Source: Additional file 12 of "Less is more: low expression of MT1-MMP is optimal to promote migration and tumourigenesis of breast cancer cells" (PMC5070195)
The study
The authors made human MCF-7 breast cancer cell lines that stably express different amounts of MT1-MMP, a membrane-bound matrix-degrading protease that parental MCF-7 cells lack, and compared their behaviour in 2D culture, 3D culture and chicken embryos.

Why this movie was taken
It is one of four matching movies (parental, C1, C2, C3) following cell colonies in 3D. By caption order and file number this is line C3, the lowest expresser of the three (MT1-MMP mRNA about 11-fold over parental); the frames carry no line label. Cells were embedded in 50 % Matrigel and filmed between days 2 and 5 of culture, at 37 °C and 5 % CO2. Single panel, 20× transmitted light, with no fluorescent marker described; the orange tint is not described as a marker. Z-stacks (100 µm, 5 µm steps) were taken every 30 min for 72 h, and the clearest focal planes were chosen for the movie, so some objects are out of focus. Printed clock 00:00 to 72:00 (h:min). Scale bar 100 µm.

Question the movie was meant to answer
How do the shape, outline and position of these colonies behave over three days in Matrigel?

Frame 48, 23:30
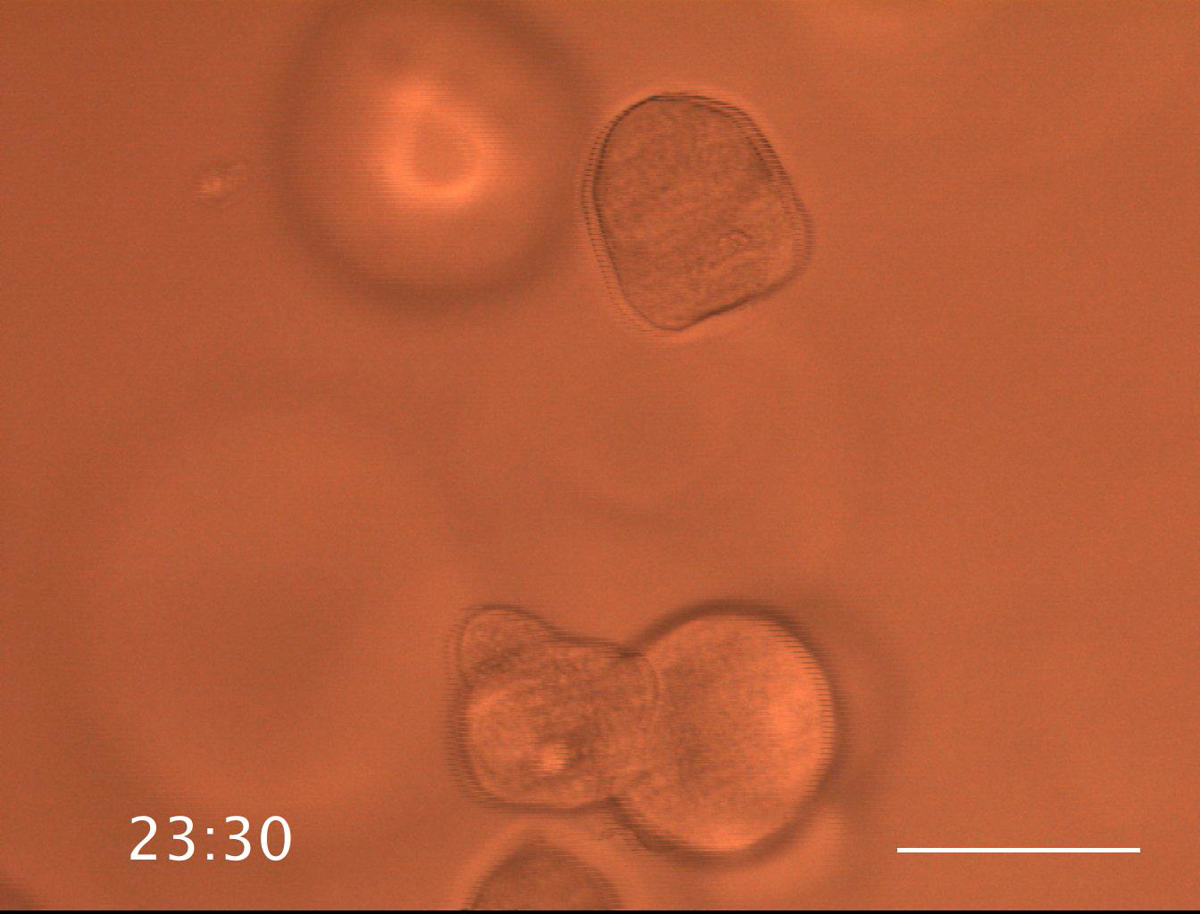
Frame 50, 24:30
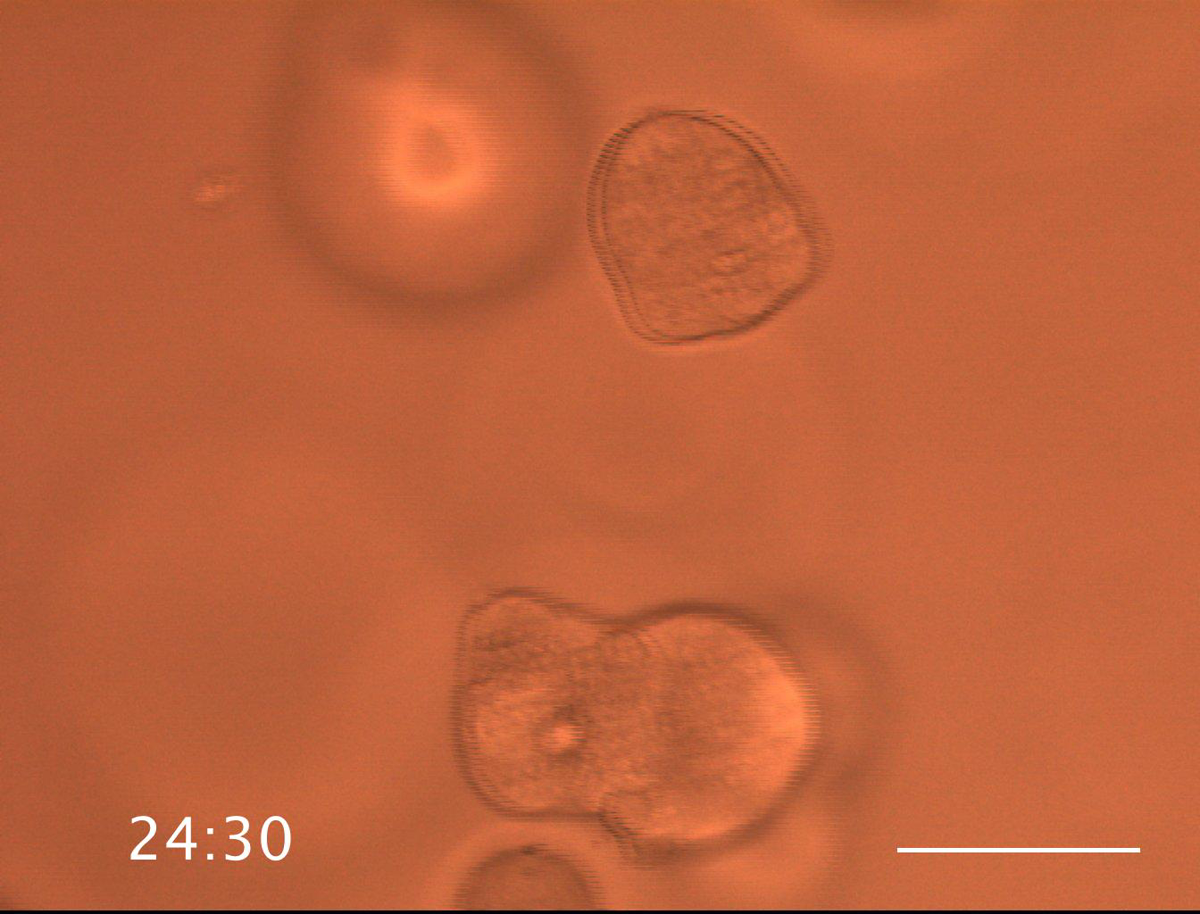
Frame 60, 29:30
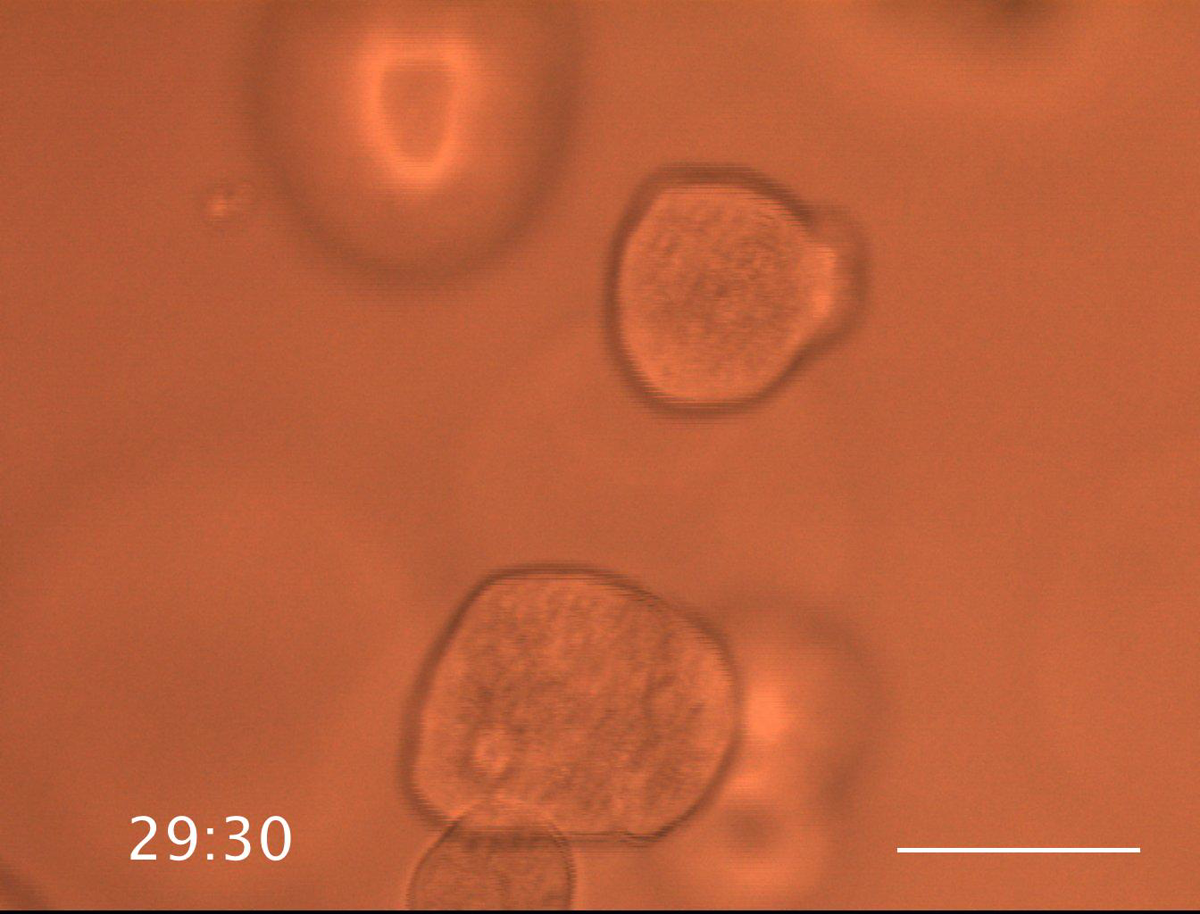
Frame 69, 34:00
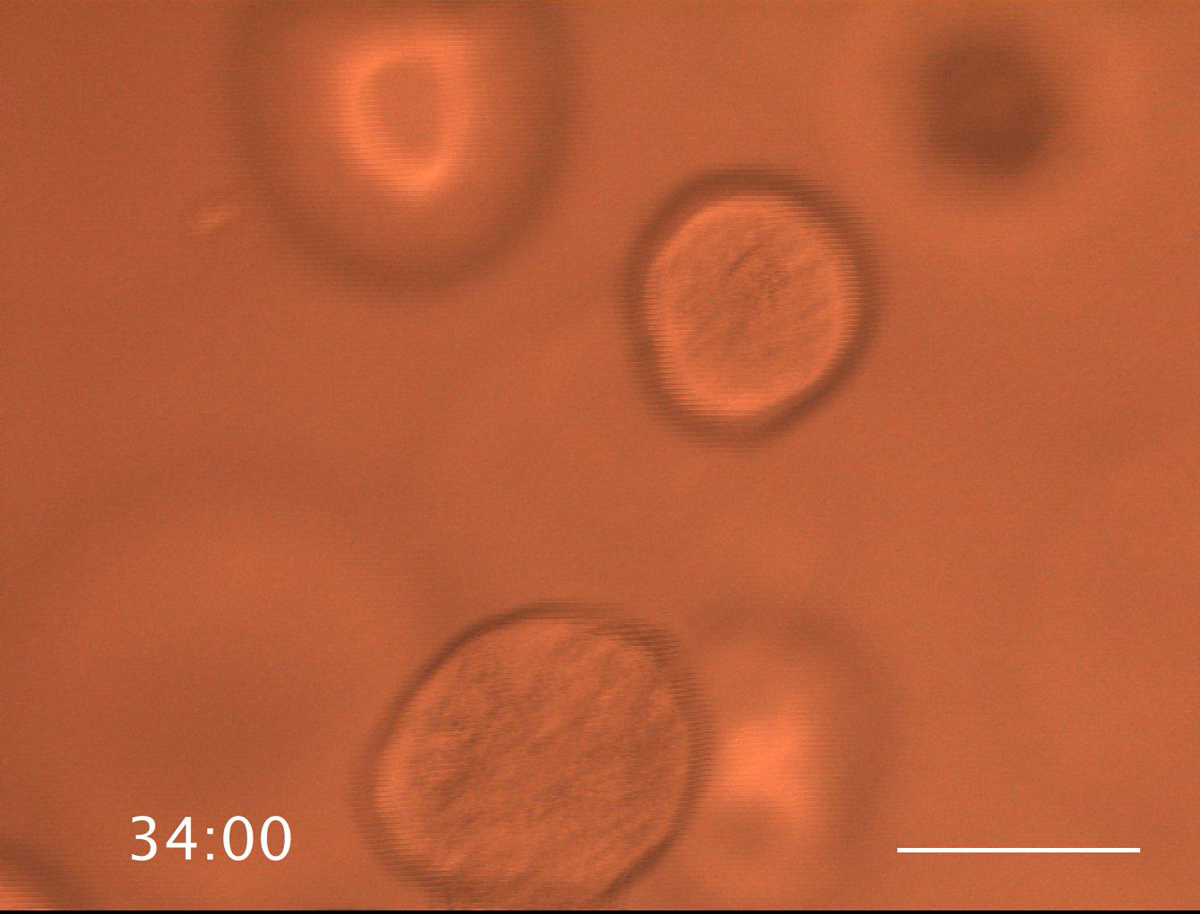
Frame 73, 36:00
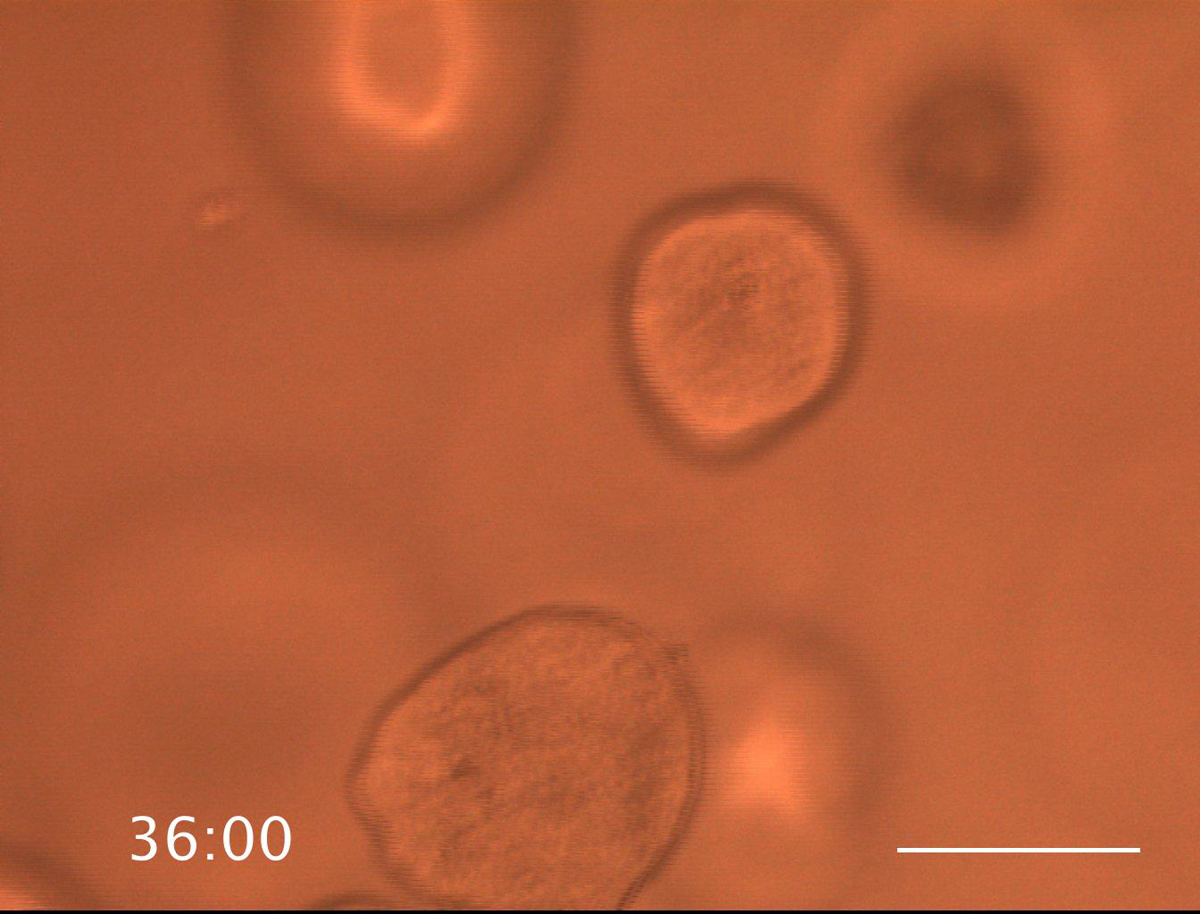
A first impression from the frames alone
The upper colony probably migrates in depth as well as laterally. Seen: the upper colony changes from a dark, sharp body (22:30) to a bright body with a broad dark rim (28:30 to 34:00), while the small debris keeps much the same appearance. A changed choice of focal plane alone should alter both. Inference: the colony moves along the optical axis relative to the debris while it also travels laterally, so the displacement in the notes may underestimate its path. Established: transmitted-light contrast inverts on opposite sides of focus. After about 51:00 the debris also fades, so later defocus cannot be read this way.

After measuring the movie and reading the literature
A drifting colony also changes depth, cause unknown
One breast cancer cell colony in the gel probably shifts in depth while it slides sideways, but a colony of the unmodified parental cells shows a similar change, so the movie does not show that the colony crawls in depth or that the added enzyme is involved.

The test that would decide this, finding the sharpest plane for colony and debris in the original stacks, cannot be run on the published movie. What follows is optical inference from one colony.

Between 22:30 and 34:00 the upper colony changes from dark and sharp to a brighter body inside a broad dark rim. Its core rises from about nine grey levels below background to level with it, and the rim widens from about 10 to 25 pixels, gradually. Combed, doubled outlines in some frames do not explain it: the trend persists in the least affected frames. The debris keeps nearly the same contrast, with a slight decline at the end that counts against full independence. The debris does fade later, when other objects also change. Scaled from that period, shared refocusing should have cost it about six grey levels; it lost 0.4 to 3, depending on the measure, assuming a linear response.

Two other colonies in the window do not brighten. Earlier in the movie the lower colony brightens while the upper one and the debris do not follow. A true plane switch, seen in C1, changes the field abruptly. A depth change relative to the surroundings is therefore likely for this colony, about 75%. It also moved 42 um sideways relative to the debris.

'Migrates' goes further than the evidence. In the parental movie, without MT1-MMP, one of three measured colonies gains a wide rim (6 to 17 pixels) while two neighbours stay sharp. Its core brightness is contaminated, so only the rim is used. C1 is weak and C2 cannot be separated. Settling, gel softening, pulling by neighbours or growth remain possible, though one parental neighbour grows as much without defocusing. Neither size nor direction of the depth change can be given. That the 2D path is an underestimate is geometrically right if depth changed, but unquantified.

The paper names 'migratory behavior' and shows this colony in Figure S3a, contrast change included, but does not discuss depth. Figs. 9, 10 and 14 do not report it. Three-dimensional tracking of aggregates translocating in Matrigel was published in 2015 (PMC4366230), and passive displacement of embedded spheroids is a recognised problem (PMC12859480). What is left is one more example of a known kind.

Verdict: observation confirmed for one colony; relative depth change likely; active migration in depth untested and not specific to this line.

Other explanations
1. Changed focal plane or focus drift alone (about 13%). For: planes were hand-picked; late frames share a focus change; debris declines slightly at 64-69. In C1 a whole-field switch makes the upper colony jump +13 grey levels between frames 48 and 49. Against: no such jump in C3 46-69 and the references do not follow.
2. Growth or rounding shifting the equator and lensing (about 10% alone; likely contributor). For: fitted radius 96 to 123 px; the parental central colony also grows (76 to 110 px). Against: radius is inflated by the blurred rim; the thin edge becomes a broad halo; the parental upper-left colony grows as much (75 to 112 px) with its rim unchanged at 6-7 px.
3. Passive depth change (settling, buoyancy, gel softening, pull from neighbours): about as likely as active motion once depth change is accepted. For: it occurs in parental cells too. Against: debris moves little; not tested directly.
4. Refractive index change without movement: about 2%; would not by itself widen the rim progressively.

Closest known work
Nearest: PMC4366230 (opened, passages): z-series of tumour-cell aggregates in Matrigel every 30 min, speed from x,y,z centroids. Same: aggregates translocate and are drawn together. Differs: true depth, other lines such as MB-435-Br1, and MCF-7 listed as non-coalescing. Left as new: only a defocus-based example in an MCF-7 MT1-MMP line.
PMC5338862 (opened, passages): melanoma on the same platform; 3D centroid tracks; aggregates translocate and distort the gel.
PMC12859480 (opened, passages): embedded spheroids displaced by matrix detachment or handling; x,y only.
PMC10903482 (abstract only): collective migration and rotation within mammary organoids.

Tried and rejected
Blurred upper-left ring radius as depth gauge: 150-182 px scatter, too noisy. Depth in micrometres from rim width: optics not given. Up or down from contrast: no in-file calibration. Lower-colony patch: inconsistent, replaced by the fit in a check. Parental central core brightness: not monotonic (-7.0, -7.2, +8.9, +0.8, -2.0), contaminated by adjacent bright blurred objects; only its rim is used. C1 upper colony before the plane switch: modest (-4.1 to +1.5; rim 6 to 11 px), and the C1 central reference is noisy, so C1 is not counted. C2: colonies change together. My first report's statement that most colonies go the same way was not counted systematically and is dropped.

